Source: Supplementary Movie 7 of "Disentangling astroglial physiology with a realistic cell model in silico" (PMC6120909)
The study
The authors build ASTRO, a computer tool for making realistic astrocyte models, and constrain and compare the models with electrophysiology, imaging and electron microscopy of real astrocytes.

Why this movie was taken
It supplies experimental calcium-indicator recordings to set beside simulated ones. An astrocyte in area CA1 of an acute hippocampal slice (Sprague-Dawley rat, P21-28) is held in whole-cell mode with a patch pipette, which fills it with the calcium indicator Fluo-4 (200 µM; brighter when calcium rises). The methods also list Alexa Fluor 594 as a morphological dye, but the related figure shows the Fluo-4 channel. Two-photon excitation at 800 nm; no stimulus is described. Single panel in false colour without a colour key; brighter colours presumably mean more fluorescence. Frame width 84 µm. The printed clock runs from 0 to 299 s over 300 frames; the methods give 3-5 frames per second for 2-3 min, so the clock may not be real time.

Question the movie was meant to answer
Does Fluo-4 fluorescence change over time in an unstimulated astrocyte in a slice, and if so, where and with what time course?

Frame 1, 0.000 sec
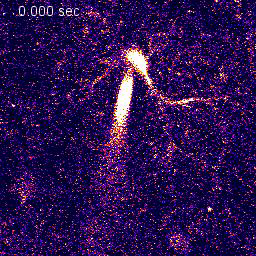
A single CA1 astrocyte is being filled with Fluo-4 through a whole-cell pipette, and the saturated soma, roughly 10 µm long, shows that dye has already entered it. The bright, tapering rod beside the soma is the pipette, a dye reservoir that fades as it leaves the focal plane, so its brightness says nothing about the cell's calcium. One main process leaves the soma, thins and bends away from the pipette, with a brighter stretch some 15-20 µm out; a fainter branch runs off the opposite side.

Most of an astrocyte's membrane lies in a sponge of nanoscopic leaflets around synapses, too fine to resolve here, and may contribute to the grainy haze. In other work, astrocyte calcium rises through IP3-triggered release from endoplasmic reticulum, entry across the membrane and mitochondrial efflux, often locally in processes without involving the soma. Fluo-4 reports these rises, but at 200 µM it also buffers calcium, probably blunting and slowing them.

The recording asks whether such events arise without a stimulus. One frame cannot separate raised calcium from more dye or a thicker, better-focused segment, so the bright stretch is only a candidate site. Somatic saturation could hide further rises there. The dim distant patches may be other cells, unidentified.

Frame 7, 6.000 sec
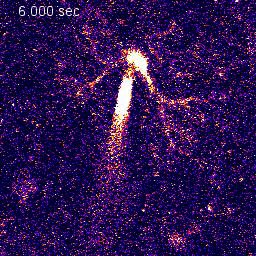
The astrocyte's processes already change their Fluo-4 signal independently, while its saturated soma cannot be read. The main process is forked: its second daughter branch, barely traceable at first, gains about a third in signal from 2 s, and the haze of unresolved leaflets around it brightens as well. The first daughter does the opposite, losing about a fifth of its signal over the first 5 s. The branch on the opposite side of the soma is clearer by 5-6 s, and faint processes appear on the side of the soma away from the pipette.

A local calcium rise in the second daughter's territory while calcium is cleared from the first would explain opposite changes within one fork. Continuing dye entry could brighten the second daughter but would not dim the first. A focal shift of the whole cell is less likely, because the saturated parts of pipette and soma keep their size within frame noise, although a slight tilt is not excluded. No wave travels out from the soma, and the changes are small, so a spontaneous calcium event is plausible but not yet established.

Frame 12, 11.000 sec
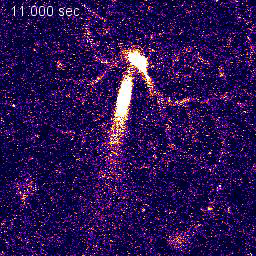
The astrocyte's second daughter branch now ends a sustained rise in Fluo-4 signal. It stays raised through 9-10 s, with frame-to-frame flicker of about a tenth, and is back to its starting level by 11 s, so the episode lasts roughly 8 s. The haze around it fades with it. Dye filling would not reverse in this way, and the whole territory changes rather than one thin line, so a local calcium rise, slowly cleared and prolonged by 200 µM Fluo-4, is a reasonable reading.

The opposite branch, clearer at 5-6 s, also falls back by 11 s. A thin process about 17 µm from the soma, on the opposite branch's side and away from the pipette, has been raised since about 4 s and is clearest at 7-8 s; a second local rise would explain it. The first daughter only flickers around a slowly declining level.

Nothing visibly spreads between these places. Few photons from small dye volumes explain the changes that last a single frame, and slight movement of the thinnest processes remains possible. The soma remains saturated and uninformative.

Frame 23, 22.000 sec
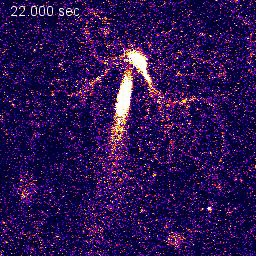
The astrocyte's opposite branch now holds a raised Fluo-4 signal in its outer part for several seconds. It is near its usual level at 14-17 s, then about a third brighter from 18 to 22 s, when it can be followed farther from the soma and ends in a faint, diffuse spread. A slow, local calcium rise could do this, and a heavily buffered rise would be expected to linger. Dye still moving into the branch is also possible, so its earlier fading was weaker evidence against filling than it seemed. A focal drift has little support, because the pipette, the gap between pipette and soma, and the soma's saturated area stay within noise.

The change is not shared by the whole cell: neither daughter of the main process rises. The thin process beyond the soma, raised since about 4 s, keeps its signal until about 21 s, on its own schedule. No front travels outward, and the saturated soma cannot show whether it took part. If the branch signal returns to its earlier level while focus holds, calcium would become the better explanation; continued growth would favour filling.

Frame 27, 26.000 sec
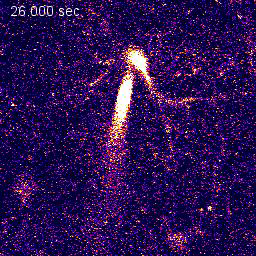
The astrocyte's opposite branch loses the extended Fluo-4 signal it held up to 22 s. Its outer part drops at 23 s and is back at or below its earlier level by 25-26 s, leaving a short, thin segment nearer the soma. Steady dye filling would not produce this retreat, so a local calcium rise now being cleared, perhaps by pumps returning calcium to the endoplasmic reticulum or out of the cell, becomes the better explanation.

The test I set is largely met. Soma and pipette keep their saturated areas within noise, and the first daughter branch stays at its usual level, so the focus of the cell as a whole appears to hold. The main process looks thinner for a frame or two near 24 s, which may be noise or slight movement. A very fine distal process could still slip out of focus alone, and the rise was modest, so this is a probable rather than a proven calcium event. No front links the branches.

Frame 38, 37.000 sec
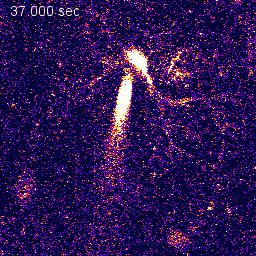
The astrocyte now shows two local Fluo-4 rises in turn. First, a fine outer twig of the opposite branch, roughly 17-27 µm from the soma, nearly doubles its signal at 29 s, peaks again at 34 s and is back by 37 s. The nearer part of the same branch rises far less, so this is probably calcium released or admitted in the twig itself.

Then, within a single frame at 37 s, a short curved process and an adjoining cluster on the main-process side brighten by about 80-90%. Together they are about 8-10 µm across and lie 12-15 µm from the soma. A faint line already lay along part of this course, so dye was there beforehand, and filling would not brighten it so abruptly. The main process, both daughters, the soma and the pipette change little, which argues against a focal shift of the whole cell, though one fine process could still have moved into focus.

Release from endoplasmic reticulum or mitochondria, or entry across the membrane, could start such rises without the soma; in other work, mitochondrial release and membrane channels both drive spontaneous local events [PMC8533159]. Persistence with a gradual decline would support calcium; loss within a frame would not.

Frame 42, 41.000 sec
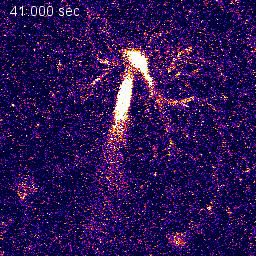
The astrocyte sustains its calcium-like rise near the main process. The curved process stays 55-95% above its resting level from 37 to 41 s, still peaking at 40 s, while the adjoining cluster is brightest at 38 s and falls by about half at 39 s. The fuzzy neuropil around them, where unresolved leaflets lie, brightens too, giving a compact territory of some 60 µm². A single thin process drifting into focus would not readily light its surroundings, so local release or entry, slowly cleared and drawn out by Fluo-4's own buffering, is the better explanation. The uneven course could reflect repeated small releases, though frame noise contributes.

The rest of the arbor largely stays as it was: the main process, both daughters and the opposite branch change by less than a tenth on average. A short process on the opposite side rises by perhaps a fifth. The pipette's saturated part keeps its length, so neither a focal shift nor a cell-wide calcium rise is seen. No front reaches the soma side of the territory, and the saturated soma cannot show whether it responded.

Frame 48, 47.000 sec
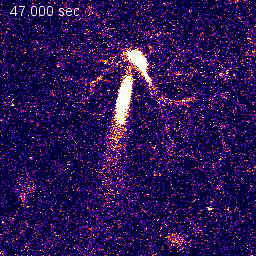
The astrocyte clears its calcium-like rise beside the main process in two steps. The curved process, still about half above its resting level at 41 s, returns to it by 44 s. The adjoining cluster outlasts it, staying about 45-55% raised through 45 s before dropping at 46 s. The two parts therefore rose together but decayed separately, as they might if each has its own release, entry or clearance. The whole episode lasts about 7-9 s on this clock, and pumps plus slow unbinding from Fluo-4 could set that pace; in a model of fine astrocyte processes, more indicator lengthened the peaks [PMC6726244].

As the site fades, the middle of the first daughter branch brightens by about a third at 44-45 s and is back by 46 s, with its outer part slightly raised as well. This may be a brief local rise there. The second daughter and main process do not measurably change, and the pipette keeps its length, so a focal shift is not needed to explain either the fading or the new brightening.

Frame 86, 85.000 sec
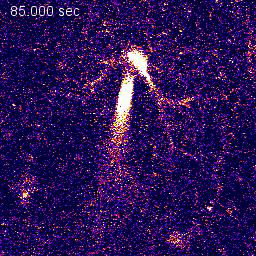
The astrocyte gives further local Fluo-4 rises, each in a different place. From 50 s a thin process about 21 µm out, on the opposite branch's side and away from the pipette, more than doubles its signal, holds it to about 55 s, and fades by about 60 s; its link to this cell is likely but not traced.

Near 60 s the second daughter's oblique side branch, some 30-38 µm from the soma, brightens. It builds over about 3 s to roughly 60% above rest, with a smaller rise where it joins the parent branch, and is gone by 62 s. Part of it was faintly traceable earlier, so it held dye beforehand, and filling would not reverse. Local release or entry remote from the soma fits; a fine process passing through focus remains possible for so brief a change.

The opposite branch is then raised by about a fifth from 61 to 69 s. Around 72-74 s a small spot in the cluster that lit at 37 s shows again, weakly, without the curved process. The first daughter stays at its usual level, pipette and soma keep their saturated size, and by 85 s the arbor is at rest. The soma remains uninformative.

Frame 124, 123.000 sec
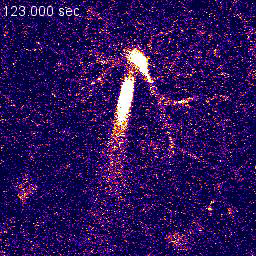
The astrocyte's main branches stay near rest through most of these 38 s, but local rises appear late in the interval. At 113 s a compact patch of some 25-30 µm² beside the pipette, about 20 µm from the soma, more than doubles its signal, holds it for 5 s and is gone by 120 s. Its abrupt start and sharp end suit a local calcium rise in fine processes; no branch can be traced to it, so it could belong to this cell's leaflets or to a neighbour. A thin strand about 23 µm out, on the side away from the pipette, is more weakly raised at 117-123 s.

The second daughter's distal fork, with less of the oblique side branch, is about a third to a half brighter from 120 s and still raised at 123 s. This is near the place that lit at 60 s, so recurrence makes a local source there more likely.

The opposite branch flickers without a sustained rise. The first daughter keeps its bright stretch throughout, so thickness or a steady dye load probably explains that stretch better than repeated calcium rises. The arbor has not brightened progressively, which suggests that dye loading is near steady state, although the saturated soma cannot confirm it.

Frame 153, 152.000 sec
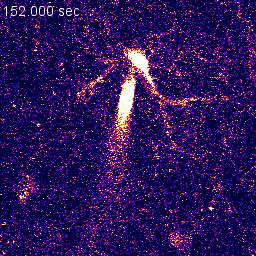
The astrocyte again raises Fluo-4 signal in the outer part of its opposite branch. From 148 s it is mostly brighter, reaching about a third above rest by 151-152 s, with a line to some 20 µm from the soma and a possible split near its end. The earlier changes at 138-147 s do not exceed noise. The second daughter's fork, raised at 123 s, returns to rest by 129 s, so that rise lasted several seconds.

Short-lived rises occur elsewhere. A thin process about 9-17 µm from the soma, on the main-process side but away from the pipette, nearly doubles at 130 s and falls again within a few frames. The patch beside the pipette that lit at 113 s lights again at 142-144 s and weakly at 147-150 s. Recurrence at one spot favours a local calcium source over chance movement, though the patch still cannot be traced to this cell.

The main process and first daughter keep a steady level. With the saturated pipette and soma unchanged, slow sideways drift of well under 1 µm is the only movement evident, so a tilt is not needed to explain these changes. No outward front is visible.

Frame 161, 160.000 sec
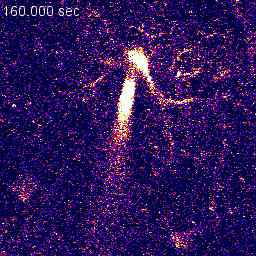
The astrocyte again raises calcium-like signal in the curved process and cluster that lit at 37 s: same side, about 13 µm from the soma. The cluster brightens alone at 153-154 s, about half above rest, and falls by 155 s. The curved process then rises faintly at 156-157 s and nearly doubles at 158 s; the cluster follows two frames later, more than doubling at 160 s as a compact spot and adjoining line. At 37 s both had lit in the same frame, so the two parts can fire together, alone or in sequence. Two neighbouring sites of release or entry, loosely coupled by diffusion, would explain this better than one process moving through focus.

A short process close beyond the soma also brightens from 159 s, and the second daughter's distal fork is slightly raised at 156-158 s. The first daughter, the main process and the opposite branch show no loss at 160 s, and soma and pipette keep their saturated size, so tilt is unlikely. The soma's own calcium stays unreadable. Whether the cluster fades smoothly is the next test.

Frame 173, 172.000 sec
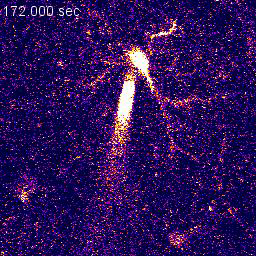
The astrocyte's recurring site beside the main process now declines as a local calcium rise should. The cluster, more than doubled at 160-162 s, falls steadily to half that rise by 166 s and to rest by 169 s; the curved process is back by 167 s. Soma, pipette and first daughter branch stay unchanged through this fade, so clearance by pumps, prolonged by Fluo-4's buffering, explains it better than defocus. The second daughter rises by about a half at 163-165 s, with its distal fork following unevenly to 168 s.

A second site then fires: a thin, kinked process about 10 µm long, starting some 9 µm from the soma's centre and on the main-process side. Its outer end brightens first, slightly at 170 s and about 3.5-fold at 171 s, when its inner part has hardly changed. By 172 s the inner part has more than doubled, while the signal close to the soma remains low. Calcium therefore probably starts near the tip and spreads or regenerates toward the soma, weakening as it goes, though two frames are a thin basis for a speed. The first daughter does not dim at this moment, so tilt is not supported.

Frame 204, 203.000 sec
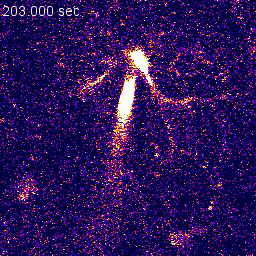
The astrocyte is at its most active so far, with three territories rising in turn. The kinked process stays roughly doubled after 172 s, dips to about half that rise at 182 s, then fires again at 184-188 s, almost as strongly, and is back by 190-192 s. Two releases at one site, each cleared over seconds, fit well.

Meanwhile the second daughter's territory lights from 175 to 181 s. The fuzzy neuropil beside the branch brightens first, at 175-176 s, and the branch with its distal fork follows at 177-179 s, about 65-90% above rest. The patch covers some 80 µm², far more than one thin process moving into focus. Calcium may rise first in fine side processes and leaflets, then reach the branch.

A bent process on the opposite side, about 12-22 µm from the soma and away from the pipette, brightens briefly at 173-174 s and again at 186-192 s, nearly doubling.

Finally, the opposite branch rises by about 60% at 202-203 s along two closely spaced strands, roughly 11-21 µm out. The first daughter and main process stay steady throughout, so focus appears to hold, and no front leaves the soma, which remains uninformative.

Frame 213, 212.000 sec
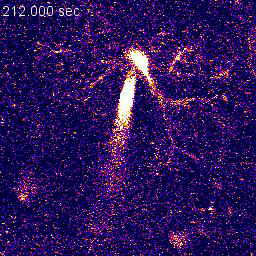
The astrocyte's opposite branch quickly clears its rise: strongly raised at 202-203 s, it is back to rest by 205-206 s. A fall over about 3 s, with soma and pipette unchanged, suits pumps emptying a small volume, even against Fluo-4's slow release of calcium.

As it fades, other sites start. A small site about 30 µm from the soma, on the first daughter's side, has been roughly doubled since 207 s. At 212 s the curved process of the recurring site doubles within one frame, having been near rest at 211 s; its adjoining cluster does not join in. A third episode suits a local site that repeatedly releases or admits calcium, and again shows that curved process and cluster can act separately.

In the same frame a distant streak about 27 µm from the soma on the opposite side also jumps. Two sites some 40 µm apart starting together could be chance, or could share an input from the surrounding tissue. The second daughter and its fork do not change, and the main process stays steady, so a tilt exposing many processes at once is not supported. No front links these places.

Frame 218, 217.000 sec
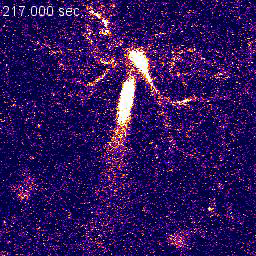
The astrocyte produces its sharpest local Fluo-4 rise yet, in the bent process on the opposite branch's side that lit at 186-192 s. This is not the kinked process of 172 s, which lies on the other side of the soma. The bent process is at rest at 214 s. At 215 s its inner two-thirds is about three times brighter than at rest, while its outer end has risen by only about half; by 216-217 s the whole length, roughly 12-22 µm from the soma, is two to four times brighter. Calcium probably spread outward along it, or successive sites opened, within about a second.

The rise is not confined to that line. From 215 s a short process between it and the opposite branch brightens by about half, and the haze around them lights as well, so a sector of some 100 µm² responds together. Unresolved leaflets probably share the calcium rise.

The recurring curved process stays about doubled until 216 s and is still some 80% raised at 217 s, so its third episode continues. The second daughter, first daughter and main process do not change, and pipette and soma keep their saturated size, which leaves little room for tilt.

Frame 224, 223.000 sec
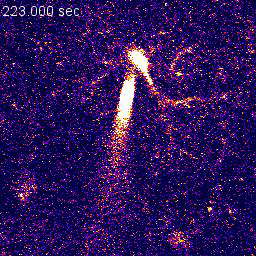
The astrocyte now clears the sharp rise in its bent process: the signal, nearly tripled at 217 s, falls steadily through 218-220 s and is at rest by about 221-223 s. The short process beside it, raised from 215 s, decays over the same seconds. A rise over about two frames followed by a slower, steady fall suits local release or entry cleared by pumps. The sector fades where it lit, without advancing into the rest of the cell.

The recurring curved process beside the main process behaves differently. It never returns to rest: it sags to about 65% above it at 218 s, then climbs to its highest level of this episode at 220-221 s and is still nearly doubled at 223 s. A second release on top of the first would explain this. Its cluster joins only weakly, at 222-223 s, as a small spot. The distant streak on the opposite side peaks at 219 s and declines.

The first and second daughters and the main process stay within noise, so these separate courses are unlikely to come from movement. The saturated soma cannot show whether it takes part.

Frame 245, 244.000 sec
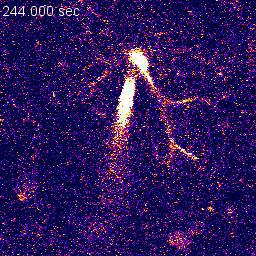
The astrocyte's most active sites fire again, one after another. The recurring curved process fades to rest by about 229-230 s. The compact cluster beside it then lights first, at 231-232 s, and the curved process follows at 234 s with its strongest rise so far, about 2.5 times its resting signal, decaying smoothly to rest by 240-241 s. At 158-160 s the order was the reverse, so the site has no fixed starting point; two neighbouring sources that can each trigger or diffuse into the other would fit. The bent process rises weakly at 230-232 s, and the outer twig of the opposite branch by about 60% at 237-238 s.

At 243 s the second daughter's oblique side branch begins to brighten near its base, some 30 µm from the soma. By 244 s the side branch has more than doubled and the distal fork and parent branch are joining in. This is probably the same source that lit near 60 s. Calcium seems to start in the side branch and move toward the parent. The main process and first daughter hold their level and the pipette keeps its length, so a focal shift is unlikely.

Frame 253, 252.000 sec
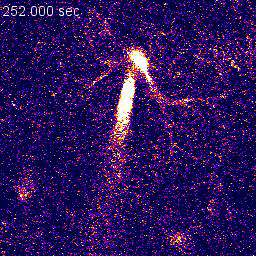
The astrocyte's second daughter completes a brief rise that runs toward the soma. The oblique side branch peaks at 244 s; the parent branch back toward the fork peaks a frame later, at 245 s and less strongly. Both are near rest by 247-248 s. The distal fork rises once more at 249 s. Calcium generated in the side branch, weakening as it spreads into the larger parent, would give this order, and pumps could clear so small a volume within about 3 s even though 200 µM Fluo-4 should slow the fall. The main process and first daughter do not change.

New rises then appear far apart. A point near the outer end of the opposite branch brightens at 247-249 s. At 249-252 s the distant streak that lit from 212 s more than doubles again, and the bent process rises modestly. At 251 s a site about 31 µm from the soma, on the first daughter's side, more than doubles within one frame and is still strongly raised at 252 s, with haze around it. It may be a distal territory of this cell, though no branch connects it visibly. Each place keeps its own timing, and no front leaves the soma.

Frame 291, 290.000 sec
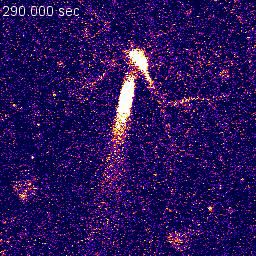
The astrocyte continues to show brief local Fluo-4 rises, though none as strong as those at 217 or 244 s. The distal site about 31 µm out, nearly doubled at 252 s, declines fairly smoothly to rest by 259-260 s; an abrupt start and an 8 s decay suit a calcium rise cleared by pumps. The recurring curved process rises once more, about 60% above rest at 257-259 s, and is near rest at 260 s, a weaker and shorter episode without its cluster. At 270-274 s a small site about 26 µm from the soma, on the same side as the distal one but some 6 µm from it, more than doubles at its peak and is back at 276 s.

The opposite branch and second daughter stay at or somewhat below their usual level, and the oblique side branch does not light again. From about 270 s the main process also dims slightly, by roughly a tenth, while the first daughter's bright stretch holds. This slow, shared loss is unlike the local rises; gradual focal drift or bleaching is more likely than calcium. The arbor still shows no progressive brightening, which fits near-complete dye loading.

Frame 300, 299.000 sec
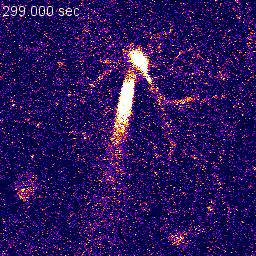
The astrocyte ends the recording with only small Fluo-4 changes. The outer twig of the opposite branch rises by about 60% at 297 s and falls again by 299 s, and the recurring curved process is about a third raised at 297-298 s; brief calcium rises could do this, but so could noise in the second case. The second daughter stays below its usual level, recovering slightly from 295 s. The main process remains about 15-20% dimmer than earlier, so the slow late loss has not reversed.

Over the whole movie, Fluo-4 signal clearly varies without a stimulus, as local rises lasting about 2-18 s in thin processes and the haze around them, several at recurring sites. During the strongest rises the uninvolved branches, the pipette and the soma's saturated area stay steady, so movement of the cell through focus explains them poorly. No wave from the soma is visible, though saturation hides the soma itself. Local release or entry, followed by clearance, is the likely cause. Without a calcium-independent dye signal, movement of single fine processes cannot be wholly excluded, and the uncertain clock leaves true durations open.

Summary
An astrocyte filled with Fluo-4 through a patch pipette can raise calcium locally in thin processes, by release from endoplasmic reticulum or mitochondria or entry across the membrane [PMC8533159], then clear it with pumps. This unstimulated cell behaves that way, although its saturated soma is unreadable. Small rises occur early in the second daughter branch (2-10 s) and opposite branch (18-22 s, outer twig 29-36 s). A curved process and adjoining cluster 12-15 µm from the soma light at 37-45, 158-168, 212-227, 231-240 and 257-259 s, with weaker partial events between. A kinked process on that side fires twice at 171-190 s. A different, bent process on the other side lights at 186-192 s and most sharply at 215-220 s. The second daughter's territory lights at 175-181 s, and with its oblique side branch at 243-247 s; the side branch also lit near 60 s. The opposite branch rises at 202-203 s, and small distal sites fire several times. The largest rises fall between 158 and 260 s. No wave leaves the soma, and the arbor does not brighten progressively.

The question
Yes: Fluo-4 fluorescence changes over time, as local rises in thin processes and the haze around them, roughly 10-40 µm from the soma. The clearest cases nearly double to quadruple the displayed signal, start within 1-3 s and last about 2-18 s on the printed clock; real durations may be shorter. Sites act mostly independently. Whole-cell focal movement explains them poorly: uninvolved branches change by about a tenth or less on average during most strong rises, the saturated pipette and soma fluctuate only as noise, and compact territories of tens of µm² light together. Movement of a single fine process cannot be wholly excluded, since no calcium-independent dye is shown. Slow sideways drift is under 1 µm, and several branches dim by about a tenth in the last 50 s. The soma's time course cannot be read, percentages refer to an uncalibrated display, and there is one cell.

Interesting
1. The curved process and its cluster light about five times, in changing order: together at 37 s, curve first at 158-160 s, curve with little cluster signal at 212 s, cluster first at 231-234 s. Two coupled hotspots, perhaps with clustered IP3 receptors or mitochondria, could do this. Confident that the signal recurs, moderately about the order, less about its source. Test with faster imaging, then deplete stores or remove external calcium.

2. Several rises start away from the soma and weaken toward it: the kinked process lights tip first at 171-172 s, the oblique side branch leads its parent at 243-245 s, and haze leads the second daughter at 175-178 s. The bent process at 215-216 s runs outward instead. Small volumes may start signals that larger branches dilute. Moderately confident of the order, not of speeds, at one or two frames. Test with fast line scans at lower dye concentration, because in a model more indicator lengthens and flattens the peaks [PMC6726244].

3. The first daughter branch keeps a bright stretch about 15-20 µm out, steady within about 5% when averaged over 50 s blocks, while its neighbours fire. It could be a thicker segment or one with higher resting calcium; geometry seems likelier. Confident about its persistence, not its cause. Test with Alexa normalisation, lifetime imaging of resting calcium and electron microscopy of the same branch.

